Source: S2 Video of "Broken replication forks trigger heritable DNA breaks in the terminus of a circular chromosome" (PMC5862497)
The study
The authors follow the terminus region of the circular E. coli chromosome, the last part to be replicated and separated, in mutants affected in the repair or degradation of broken DNA. They use live microscopy and whole-genome sequencing.

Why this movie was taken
It shows a recA mutant, which cannot do homologous recombination but still has the RecBCD enzyme that degrades DNA from broken ends. Cells make a yGFP-ParB fusion protein that binds a parS site inserted at ydeV, close to dif in the terminus; each bound copy of this site should appear as a bright green focus, over weaker green in the cell. The paper does not explain the magenta background. Single panel; cells grow on an M9 glucose agarose pad at 30°C, one image every 10 min, 67 frames. The printed number is the frame number, not a time. Scale bar 2 µm. Any arrows or stars were added by the authors.

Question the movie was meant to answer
How many terminus foci does each cell have, where are they, and what happens to them as cells grow and divide over several generations?

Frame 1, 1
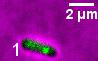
A single E. coli cell, just under 3 µm long and unconstricted, carries one clear terminus focus, so it most likely holds one unreplicated copy of ydeV, or two sisters still too close to resolve. Each focus is a cluster of yGFP-ParB on and around parS; the weaker signal through the cytoplasm is mostly unbound fusion protein, and the faint patch toward the opposite pole is too weak to count as a second copy.

The focus lies about a third of the cell length from one pole. In other work, newborn E. coli keep the terminus near the new pole, made by the last division, then move it to midcell, where it is replicated late. There MatP holds the sisters near the division machinery until FtsK and XerCD, acting at dif, help finish separation. This cell is therefore probably early in its cycle, although one frame cannot identify its new pole.

Without RecA, a broken chromosome cannot be repaired by recombination, while RecBCD can still digest DNA from the ends. A break near the terminus could thus erase parS and its focus, leaving only diffuse yGFP-ParB. The test is whether every descendant inherits a focus and keeps it; failed replication or segregation could also leave a cell without one.

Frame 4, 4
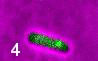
The cell is growing but has not visibly duplicated or repositioned its terminus. Over these 30 minutes it lengthens from about 2.8 to 3.3 µm without constricting, a rate that would double its length in roughly two hours. It is therefore metabolically active and building envelope despite lacking RecA.

The single ydeV focus persists in every image, so this copy of parS is still present, with no sign that RecBCD has degraded the DNA there. The focus stays about 0.8–0.9 µm from its nearer pole while the cell elongates, so it has not begun a clear move toward midcell. That fits a terminus still held near what is probably the new pole, with replication forks perhaps working elsewhere on the chromosome, although replication itself is not visible here. The diffuse yGFP-ParB brightens and fades between images without forming a lasting second focus, so these fluctuations do not indicate a new terminus copy.

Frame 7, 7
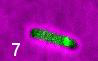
The cell keeps elongating with its terminus still parked near one pole, so growth is running ahead of any visible terminus separation. It lengthens from about 3.3 to 3.9 µm without constricting, close to its earlier rate. *E. coli* is known to insert new wall mainly along its cylinder, so a passively carried locus should drift away from the pole in proportion. The ydeV focus instead wanders between roughly 0.6 and 1 µm from that pole and ends about a quarter of the way along the cell. The terminus is therefore probably retained there, still awaiting its move to midcell.

The focus looks larger and brighter than at clock 4. This could mean more yGFP-ParB on and around parS, or newly copied sisters lying together, but signal across the whole cell also fluctuates and no second focus resolves. The marker's persistence gives no sign of DNA loss at ydeV; an unbroken terminus needs no RecA to stay intact.

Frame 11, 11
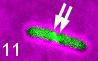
The terminus has moved to midcell and now appears as two copies, the expected order when replication finishes there. The ydeV focus leaves its polar site abruptly, crossing about 1 µm within the first 10 minutes, far faster than wall growth could carry it. It stays at midcell as one compact focus for another image, then stretches along the cell axis and resolves into two touching foci about 0.5 µm apart, marked by the authors' arrows. The larger focus at clock 7 was therefore probably not separated sisters.

The sisters straddle the cell centre rather than parting toward the poles. In other work, MatP links the terminus to the division machinery through ZapB and ZapA, and probably does so here. Meanwhile the cell grows from about 3.9 to 5.1 µm, without clear constriction. Both copies carry parS, so copying this locus succeeded without RecA. Whether both survive final separation and division remains untested.

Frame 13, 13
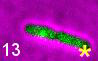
The cell is dividing, but only one of the prospective daughters keeps a visible terminus copy. Within 10 minutes of the sister ydeV foci straddling midcell, one vanishes as a clear constriction appears there. The other remains as a compact focus just beside the division site, then moves about 0.9 µm to near the middle of its half, probably released from the division machinery. The sister half, starred by the authors, has only diffuse yGFP-ParB in both images, so it still contains the fusion protein.

The most likely explanation is that one sister had a broken DNA end that could not be repaired without RecA, and RecBCD digested from it through parS. The end could be made at the closing septum, where recB mutants lose this focus from one daughter at division [PMC5638614]. It could also come from a replication fork broken earlier, whose detached arm RecBCD is thought to degrade in recA cells [PMC7326373]. RecBCD unwinds up to about 1 kb per second in vitro, so 10 minutes is ample for a nearby break. Neither the break nor the digestion is visible. Both sisters could instead lie unresolved in one half, although the remaining focus is not obviously larger or brighter.

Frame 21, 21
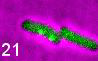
Division has produced two growing daughters, and only one has a detectable terminus. The cells part and their new poles slide out of line, so they are now physically separate. Over these 80 minutes the starred daughter never regains a focus, making a briefly dim or out-of-focus parS unlikely. It lengthens by only about 15%, from 2.9 to 3.4 µm, nearly all of it in the first 40 minutes, whereas its sister adds more than a quarter, from 2.6 to 3.4 µm. Growth is therefore already failing where the locus was lost; existing ribosomes and proteins, or whatever chromosome remains, could have carried it that far. Both cells grow more slowly than their mother did.

The other daughter holds its terminus near midcell for about an hour; the focus then enlarges, shifts toward the new pole and now appears as two foci about 1 µm apart, one at midcell and one near that pole. Replication of ydeV is the simplest explanation. Yet the cell is only about 3.4 µm long, whereas its mother showed two foci at 5.1 µm, so the alternative that it inherited both sisters unresolved remains open. One image cannot establish lasting separation.

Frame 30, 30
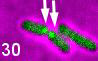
The focus-bearing daughter is now dividing with a ydeV copy on each side of the septum, so terminus loss is not inevitable in recA cells. The two foci of clock 21 separate to about 1.4 µm, then the one near the pole disappears within 10 minutes while the midcell focus persists. That copy either rejoined its sister at midcell or was lost, perhaps by RecBCD digestion after a break; the images cannot tell these apart. The midcell focus later enlarges and resolves into two, about 0.7 µm apart as a deep constriction forms between them. Thus the earlier two-focus state was not the lasting separation of sisters. Both copies still sit beside the new poles, where the terminus is expected after division.

This cell grows by about a third to roughly 4.5 µm, whereas its starred sister barely lengthens and still has no focus. In recB mutants, such arrest comes from loss of the nearby hipAB genes: the antitoxin HipB is short-lived, so the toxin HipA remains and blocks translation [PMC5638614]. If digestion spread from ydeV through hipAB, the same probably happened here. Running down of preexisting RNA and protein, or wider loss of the chromosome, could add to it.

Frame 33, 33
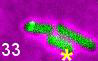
The same lineage loses a terminus copy at a second division, again in only one daughter. The sister ydeV foci began on opposite sides of the septum. Within 10 minutes the one in the newly starred daughter fades at its new pole, and by the next image only diffuse yGFP-ParB remains. The other moves about 1.2 µm over 30 minutes, from the new pole to near the old pole of its cell, as the daughters shift out of line and separate.

My clock 30 conclusion that loss is not inevitable was premature. The last trace dims in place while its sister moves away, so the two copies probably did not rejoin. RecBCD digestion from a broken end fits best, whether the DNA was cut at the closing septum or a fork had broken before; none of these is visible. The brighter diffuse signal could include freed ParB, but whole-cell brightness fluctuates.

Recurrence suggests the surviving chromosome carries an inherited defect, or that each division is risky; one lineage cannot decide. In recB mutants most such losses do recur in the cell that kept the focus [PMC5638614], explained there by a linear DNA tail that persists from a broken fork [PMC7326373]. RecBCD should remove such tails in this recA strain, perhaps not always in time. The first starred cell still lacks a focus and barely grows.

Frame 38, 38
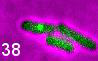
The surviving ydeV copy has returned to midcell, so the focus-bearing daughter is probably well into another round of chromosome replication. For about 40 minutes its single compact focus stays near the old pole, even edging closer to it; then within 10 minutes it crosses roughly 1 µm to just past midcell. This resembles the founder's abrupt relocation, which preceded two resolved sisters. In normal slow-growing E. coli this jump is equally rapid, coincides with the duplicated origins reaching the cell quarters, and does not need MatP's link to the division machinery [PMC10657355]. MatP is thought to help hold the terminus at midcell afterwards, so origin segregation is the likelier trigger here, although no origin is marked. The focus has not split, so terminus duplication is not yet shown. Because this terminus waited at the old pole, my clock 4 guess that the founder's focus marked its new pole is weaker.

This cell lengthens by about a fifth, so it is still growing despite its sister's loss. That starred sister lengthens only slightly and regains no focus, while the first starred cell has essentially stopped elongating. Sustained absence of the focus supports loss of parS over temporary dimming, and growth continues best where the terminus remains.

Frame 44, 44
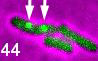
The surviving lineage has again duplicated and separated its terminus without RecA. The ydeV focus stays near midcell for about 50 minutes, briefly looking elongated and then enlarged. Within the last 10 minutes it resolves into two compact foci about 1.3 µm apart, one on each side of the cell centre and marked by the authors. The long wait followed by a sudden split fits sisters held together at the division site, probably by MatP or by remaining links between the copies, then released. When parS was copied is not visible.

The sisters lie farther apart than the pairs seen before the two losses, and no clear constriction has formed yet. The critical step is still ahead, as the paired foci of clock 21 also looked well separated but did not last.

This cell lengthens by roughly a third, while both starred cells stay without a focus and barely grow. Whatever harmed its sisters has therefore not stopped its growth or terminus replication.

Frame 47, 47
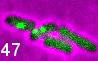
The surviving lineage divides, and for the first time both daughters keep a terminus copy without RecA. Within 10 minutes of the clock 44 split, a constriction forms between the ydeV foci, and by clock 47 the daughters' new poles have slid out of line. The sisters had already moved well clear of the division site before it narrowed, whereas in the two losses they sat beside it. This supports closing of the septum near the terminus as the risky step, though it is only one case.

About 10 minutes after constriction appears, one daughter shows two foci roughly 0.7 µm apart, and both persist in the separated cell. Its sister's focus has become elongated, perhaps an unresolved pair. Since the newborns are only about 2.5 µm long, a fresh full replication round is unlikely; more probably, ydeV had already been copied again before division, its sisters staying together. An inherited defect that causes loss at every division now seems less likely.

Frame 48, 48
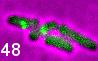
The pole-side ydeV focus disappears from the daughter that had two, while its focus nearer midcell persists. This cell therefore still has a detectable terminus, unlike the two starred daughters. The new-pole end now holds only diffuse yGFP-ParB, and the remaining focus is broader and less sharply defined. The two copies may have come back together, or one may have broken and lost parS to RecBCD digestion. One 10-minute step cannot tell these apart, but the same pattern followed the paired foci of clock 21.

The sister also keeps one focus near midcell. It is no longer stretched along the cell axis, so my clock 47 suggestion of an unresolved pair there is weaker. If the vanished focus was a true second copy, the two-focus state at birth was again not a lasting separation. Both daughters still pass this division with a terminus, while both starred cells remain without one.

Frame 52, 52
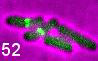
Both newly born daughters keep their terminus and grow vigorously, so this division has yielded two apparently viable lineages without RecA. Over these 40 minutes each lengthens by about a fifth to a quarter, similar to the founder's rate, while the two starred cells scarcely change and still show only diffuse yGFP-ParB. This strengthens the link between keeping parS and sustained growth.

Each daughter holds one bright ydeV focus near midcell in every image, rather than waiting near a pole as the founder's did. Probably the terminus is already held at the future division site, perhaps through MatP. The pole-side focus lost at clock 48 does not return, and the remaining focus becomes compact again; the images still cannot separate rejoining from degradation of one copy.

Both foci now look stretched across the cell width. They could contain unresolved sisters, but their shape varies between images, so duplication is not shown. Neither cell is clearly constricting, so the next risky separation lies ahead.

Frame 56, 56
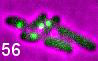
Both surviving cells divide and share out their terminus, so four daughters now carry ydeV without RecA. Each cell still shows one focus after 10 minutes, but within the next 10 minutes both split, giving four foci as the division sites bend and narrow. The authors mark one focus per prospective daughter, and all four persist as the daughters swing out of line. The stretched foci at clock 52 therefore probably already held sisters, held together until shortly before septation.

The sisters move rapidly away from the septum, toward the middle of each daughter, rather than lingering beside it as in the two losses. This supports, without proving, danger from a terminus caught at the closing septum. The lower cell's focus faded in one image before two foci appeared, so brief dimming alone does not show degradation.

With losses at two of five divisions, the defect looks sporadic, not certain in every generation. Both starred cells still lack a focus and barely grow.

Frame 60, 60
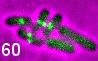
All four daughters keep their terminus and grow without RecA, so the last two divisions yielded viable lineages, at least so far. The cells whose ends are clear lengthen by roughly a quarter or more in 40 minutes, while both starred cells barely change and still lack a focus.

The ydeV foci sit near midcell, as they did at clock 52, probably already held at the future division site by MatP. In two of the cells the focus stretches across the cell width, becomes compact, then looks double again. These could be tethered sisters, but the spots do not separate along the cell axis, so segregation has not begun. The focus in the leftmost daughter becomes dim and diffuse before a compact one returns, which fits reorganisation or focus drift better than digestion by RecBCD, since lost parS could not be restored.

One cell bends sharply at its focus, perhaps starting to constrict, but no division is complete.

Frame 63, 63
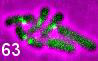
The first of the four daughters now divides its terminus between two halves, confirming that the sharp bend at clock 60 marked a forming division site. In the lower-left cell, the ydeV focus stays stretched across the cell width for 10 minutes, turns to lie along the cell axis, then resolves within another 10 minutes into two foci about 0.7 µm apart, with a clear gap between the halves. This strengthens the idea that the stretched focus held unresolved sisters, probably tethered by MatP or by remaining links.

Both copies survive so far, but they still sit beside the new poles, as in the pairs that preceded the two losses, so inheritance is not yet secure.

In the upper middle cell, the paired signal across the cell becomes one dimmer streak along its axis. The sisters may be starting to part; loss cannot be inferred, since similar dimming earlier preceded two foci. The other two daughters keep their terminus near midcell, and the starred cells remain without one and scarcely grow.

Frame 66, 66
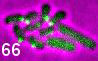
All four surviving cells are now separating their terminus, and the fate of two of the copies is uncertain. In the upper middle and right cells, the stretched ydeV focus resolves within 20 minutes into two, about 0.6 and 0.4 µm apart, and the halves swing out of line. Ten minutes later each outer daughter keeps a bright focus near its new pole. One inner daughter has only a faint spot and the other only a weak brightening barely above its diffuse yGFP-ParB.

Such abrupt, one-sided dimming around septation resembles the two starred losses, so a break followed by RecBCD digestion is possible. Temporary dimming or a shift out of focus is at least as likely. The upper middle cell's inner copy was the brighter of its pair 10 minutes ago, so the two have swapped brightness, and both inner daughters lie in the crowded middle of the colony. Earlier foci at clock 53 and clock 57 also faded for one image and returned, and the authors star neither cell.

The lower-left cell's daughters separate with a focus each, so their position beside the septum at clock 63 did not doom either copy. The leftmost cell kinks with one focus on each side. Two of nine divisions have clearly lost a copy, so the defect remains sporadic. Both starred cells stay without a focus and scarcely grow.

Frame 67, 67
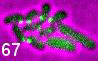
The colony ends with ten cells, and all eight descendants of the surviving lineage show a terminus focus, two of them weakly. The leftmost cell's two halves each keep a ydeV focus as they draw apart, so this division passes on both copies. The lower-left pair also keeps both, although the inner daughter's focus shifts back toward its new pole, so the copies still move after separation.

The two inner daughters that looked nearly empty at clock 66 each now contain a distinct spot, roughly half to two-thirds as bright as their sisters' foci and sharper than any speckle in the starred cells. In the right-hand pair the inner spot has become more compact since the last image. A parS site digested by RecBCD could not come back, so these copies were more probably dim or out of focus in the crowded centre than destroyed. They are faint, and the movie stops before growth or another division can test whether they are intact.

The starred cells still hold only diffuse yGFP-ParB and do not lengthen. Without RecA, then, loss in one daughter is clear at two of nine divisions, while the other seven appear to pass on both copies.

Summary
*E. coli* usually duplicates its terminus late, holds the sisters near midcell and parts them around division. Here the ydeV focus waits off-centre in the founder, moves abruptly to midcell and becomes two by 100 min (clock 11). As the cell constricts, one daughter loses its focus (110–120 min, clocks 12–13). The surviving lineage divides again with a focus on each side of the septum, and one disappears within 30 min (clocks 30–33). Its third division, after sisters separate at 430 min (clock 44), passes a focus to both daughters, as do the next two (550 min, clock 56). The last four also appear to do so by 660 min (clock 67), although two inner daughters carry only faint foci.

The likeliest explanation for the two losses is that RecBCD digested parS from a DNA end that could not be repaired without RecA. The end may arise at the septum, as in recB mutants [PMC5638614], or from an earlier broken fork, whose arm RecBCD is thought to degrade in recA cells [PMC7326373]; none of this is visible. Both starred cells almost stop growing and never divide, while focus-bearing relatives continue.

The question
Largely answered for this lineage. Terminus-bearing cells usually carry one ydeV focus, near a pole or at midcell, then two across the future division site (clocks 11, 44, 56). Two of nine divisions clearly leave one daughter without a focus (clocks 12–13 and 30–33). Five clearly pass on both, and two more probably do (clocks 66–67). At the end, eight of ten cells have a focus, two of them faint, and two do not.

Persistent absence over hours supports locus loss in the starred cells, but the two faint copies are followed for only two images. Breakage, degradation and the fate of other loci remain unseen, and one founder cannot give a reliable frequency.

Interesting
1. The first two divisions lose a terminus in succession, then seven show no certain loss, while division intervals shorten from about three hours to 90–100 min. In recB mutants, loss usually recurs in the surviving lineage [PMC5638614], explained by a persistent broken tail [PMC7326373]. Here such damage may have been inherited once, then cleared by RecBCD. Chance or adaptation to the pad could also explain this; confidence is low. Track many lineages, comparing recA with recA recB.

2. Extra pole-side foci appear, then vanish without leaving a terminus-less cell (clocks 21–30 and 47–48). The disappearance is fairly clear; sisters rejoining or one copy being digested are both possible. Label a second locus near ydeV, image every minute and compare cells lacking RecBCD.

3. Terminus-less cells elongate a little, then arrest but retain diffuse yGFP-ParB for hours; the first adds only about 15%, mostly within 40 min. In recB mutants, loss of hipAB leaves the toxin HipA active and stops growth [PMC5638614], which probably applies here. The arrest is clear in two cells, its cause untested. Compare recA with recA hipA cells, with a DNA stain and an origin marker.

